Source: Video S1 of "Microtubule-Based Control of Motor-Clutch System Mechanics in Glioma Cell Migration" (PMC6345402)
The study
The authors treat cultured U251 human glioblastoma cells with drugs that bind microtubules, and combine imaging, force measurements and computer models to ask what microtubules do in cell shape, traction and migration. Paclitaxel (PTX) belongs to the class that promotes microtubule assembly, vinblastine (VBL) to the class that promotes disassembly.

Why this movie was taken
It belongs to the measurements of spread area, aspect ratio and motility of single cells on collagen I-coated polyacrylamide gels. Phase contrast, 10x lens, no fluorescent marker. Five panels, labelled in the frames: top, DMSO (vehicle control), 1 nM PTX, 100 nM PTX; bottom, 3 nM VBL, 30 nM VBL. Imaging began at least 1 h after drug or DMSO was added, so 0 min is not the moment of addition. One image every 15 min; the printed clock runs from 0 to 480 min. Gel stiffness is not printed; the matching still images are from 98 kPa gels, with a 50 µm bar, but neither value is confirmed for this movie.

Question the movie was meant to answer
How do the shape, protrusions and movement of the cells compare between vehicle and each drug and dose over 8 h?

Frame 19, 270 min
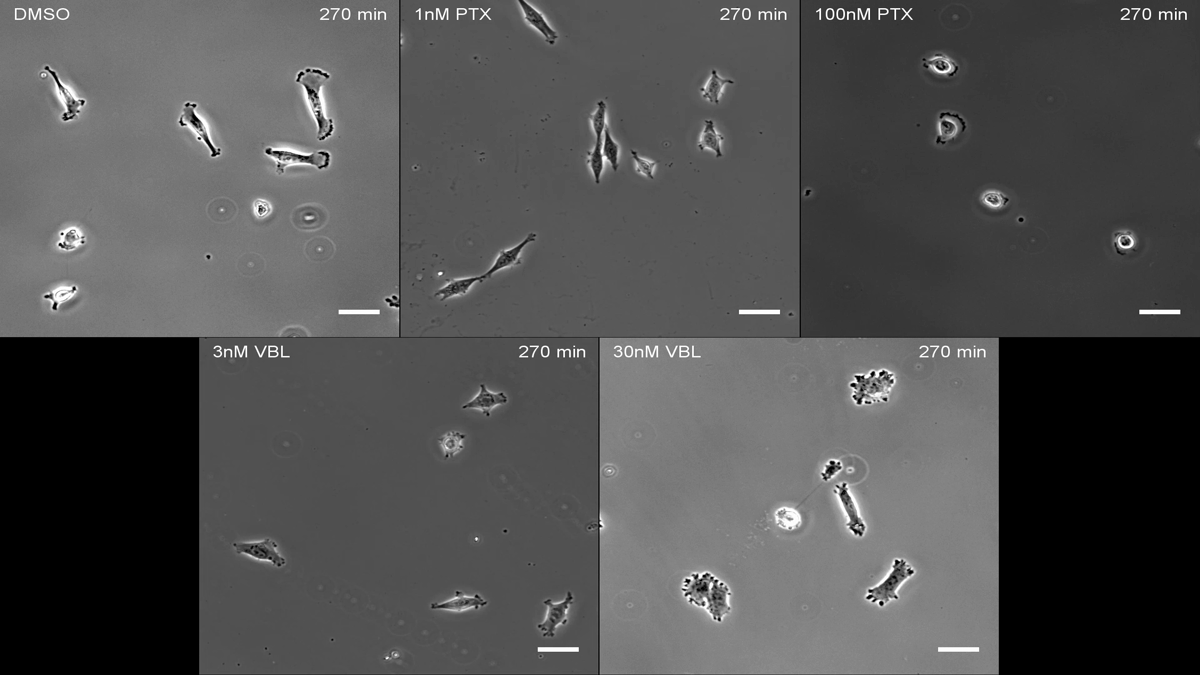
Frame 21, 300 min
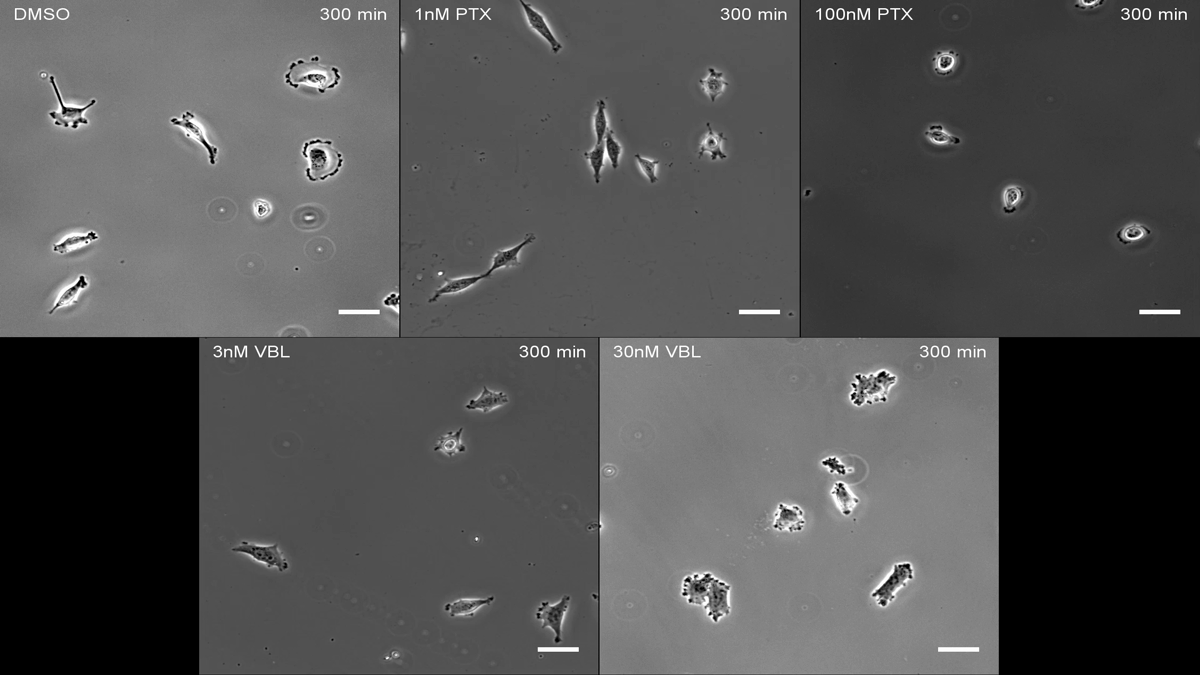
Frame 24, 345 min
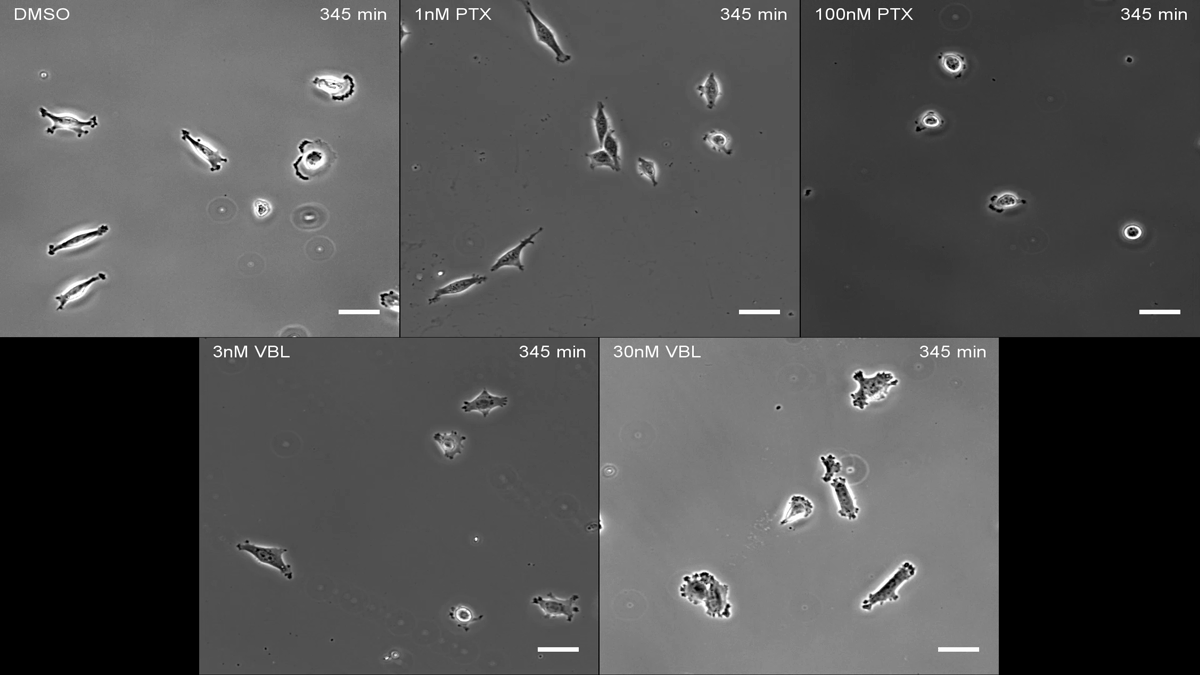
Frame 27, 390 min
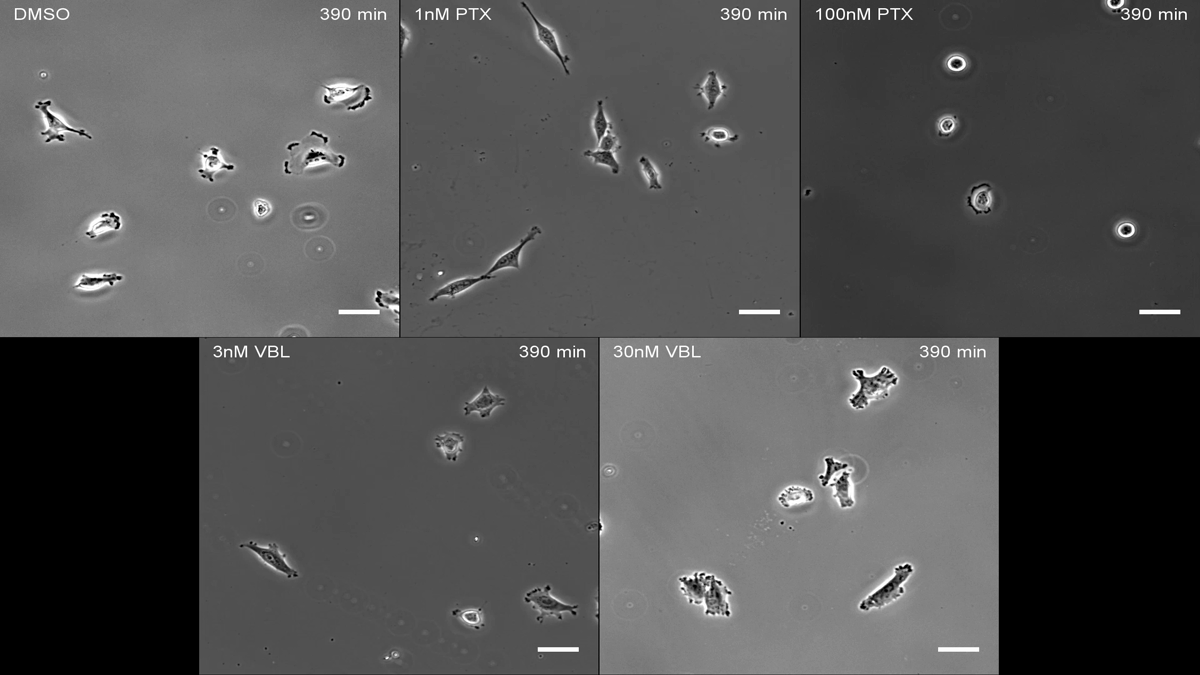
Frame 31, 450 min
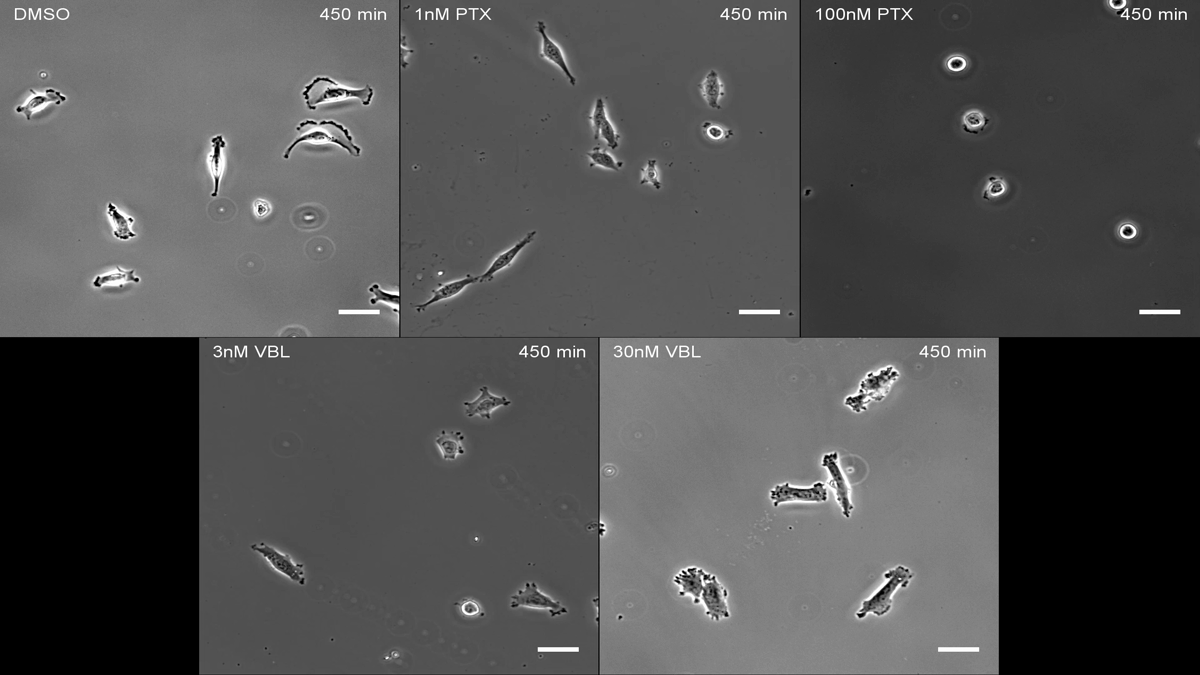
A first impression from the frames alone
An unrelated neighbour repeatedly touches the abandoned piece and ends inside one shared outline with it. Seen: the neighbour extends toward the piece, withdraws one end at 285 min, returns and abuts it, separates at 360 min, shows a bright boundary at 390 min, and by 450 min one elongated outline covers both. Inference: overlap, stable adhesion, engulfment or fusion could all give this. Transfer of cytoplasm or adhesions from one tumour cell to another through a shed piece would be unusual and is not in the background. Overlap remains the simplest reading.

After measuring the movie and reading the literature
Shed cell piece disappears into a neighbouring cell's outline
In one event, a glioma cell treated with vinblastine tore off a piece that kept changing shape until a neighbouring cell moved onto it and the two could no longer be told apart, but unlabelled images cannot say whether the piece was covered, pushed aside, swallowed or fused.

The test that would decide this, whether membrane or cytoplasm joined, cannot be run: the movie has no label and no depth. It is also one event (1 of 1 shed piece, from 1 of about 6 bodies in the 30 nM vinblastine panel).

What is seen is clear. One cell stretches between two ends, thins to a neck and tears. The smaller end stays on the gel while the main body recoils, and a fine tether joins them for about 30 minutes. The piece keeps changing shape for nearly three hours, its dark footprint growing from 128 px at 255 min to 250 px at 390 min. The neighbour touches it at 345 min, is clear of it at 360, faces it across a bright gap at 390, lies alongside at 405 and overlaps at 420. At 435 min a slit still separates them. From 450 min one bar is seen. Drift is below half a pixel and no frame repeats.

The bright boundary falls from a median of 251 at 390 min to 100-116 at 450-480 min, inside the range of a lone cell's interior (79-139). A pressed-together pair gives 153-242, so the separation is real but not wide.

Three measurements speak against a true merger. One outline in the same panel at 60-120 min turns out to be two bodies by 180 min, by overlap or division. Very dark pixels around piece and neighbour do not clearly drop. Joint area falls from 739 to 484-572 px instead of adding. One measurement also speaks against my first reading, simple covering: the piece's former strip becomes brighter than background, so the piece moved or collapsed. I therefore favour displacement under or along the neighbour, with an unresolved edge. Partial return to the parent is possible, though the timing fits poorly. Incorporation stays at about one in five.

The paper does not report it in the passages searched. Figure 2A shows, by layout, this field before the tear, labelled 98 kPa, and Figure S3 shows only rounding. Methods exclude cells that could not be tracked unambiguously. Rupture of microtubule-depleted cells into motile pieces is published for dendritic cells, so the shedding is a new case of a known kind. Vinblastine as its cause is untested here. Only the last half hour could be new, and that needs two-colour membrane and cytosol labels, z-sections and longer imaging.

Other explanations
1. Incorporation by fusion or engulfment, about 20%. For: boundary median falls to 100-116, inside the lone-cell range of 79-139; no piece re-emerges. Against: only 3 frames; no vacuole; the whole-cell pair also drops to 153-164 at times; one outline hid two bodies elsewhere in the panel; dark pixels not clearly lost; footprint does not add.
2. Collapse of the piece or partial return to the parent, about 20%. For: the piece's old strip empties; dark pixels in the lobe box go 47, 21, 18, 10 for frames 28-31 while the parent-tip box goes 15, 13, 27, 38, and parent area goes 533 to 657 px. Against: the lobe had already lost most of its dark pixels by frame 29, before the parent tip gained them; the tip falls back to 14 at frame 33; the parent was already respreading; the larger upper part lay by the neighbour.
3. Stable side-by-side adhesion with an unresolved edge, about 11%. For: resolution; overlapping control ranges. Against: a slit was resolved at 435 min.
4. Drift, focus or splice artefact, about 1%: excluded by a check.

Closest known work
Nearest opened: PMC7265309 (keyword passages). Dendritic cells with microtubules removed by nocodazole rupture 'into motile pieces'; Lfc-/- cells auto-fragment into migratory cytoplasts. Same: microtubule disruption, competing ends, rupture, active pieces. Differs: immune cells in branched paths or gels; no fate of a piece at a neighbour in the passages read. Left as new: only the single piece's apparent disappearance into a neighbour, which is unproven.
PMC12376581 (opened, keyword passages): circulating tumour cells shed nucleus-free fragments (1-11 um) taken up by endothelial and immune cells. Same: tumour-cell pieces entering other cells. Differs: shear-made, smaller, other recipients, no drug.
PMC12341899 (abstract only): enucleated cells still locomote.
PMC4552846 (abstract only): cut anucleate Dictyostelium fragments bleb vigorously.
PMC12294004 (abstract only): review of contact-dependent transfer among tumour cells.
PMC4761371 (abstract only): contact inhibition of locomotion and its loss in cancer.
Ten searches gave no report of a shed glioma-cell piece merging into another cell under vinblastine.

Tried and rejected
Fixed-threshold areas fail on bright rounded phases (frames 19-23, 27) and were not used for neighbour or parent there. Integrated phase darkness in a fixed window varied as much before as after (34-42 thousand). Row-wise internal brightness on the combined cell picked up halos and was discarded. The single hand-placed boundary line was replaced by jittered lines, which weakened the contrast with controls. My first reading, covering in place, was narrowed because the piece's old strip empties. Return of the lobe to the parent was tested by pixel counts, and the timing does not match well. Searches on neural crest fragments, keratocyte fragment fusion, glioma engulfment and vinblastine entosis gave no closer match.

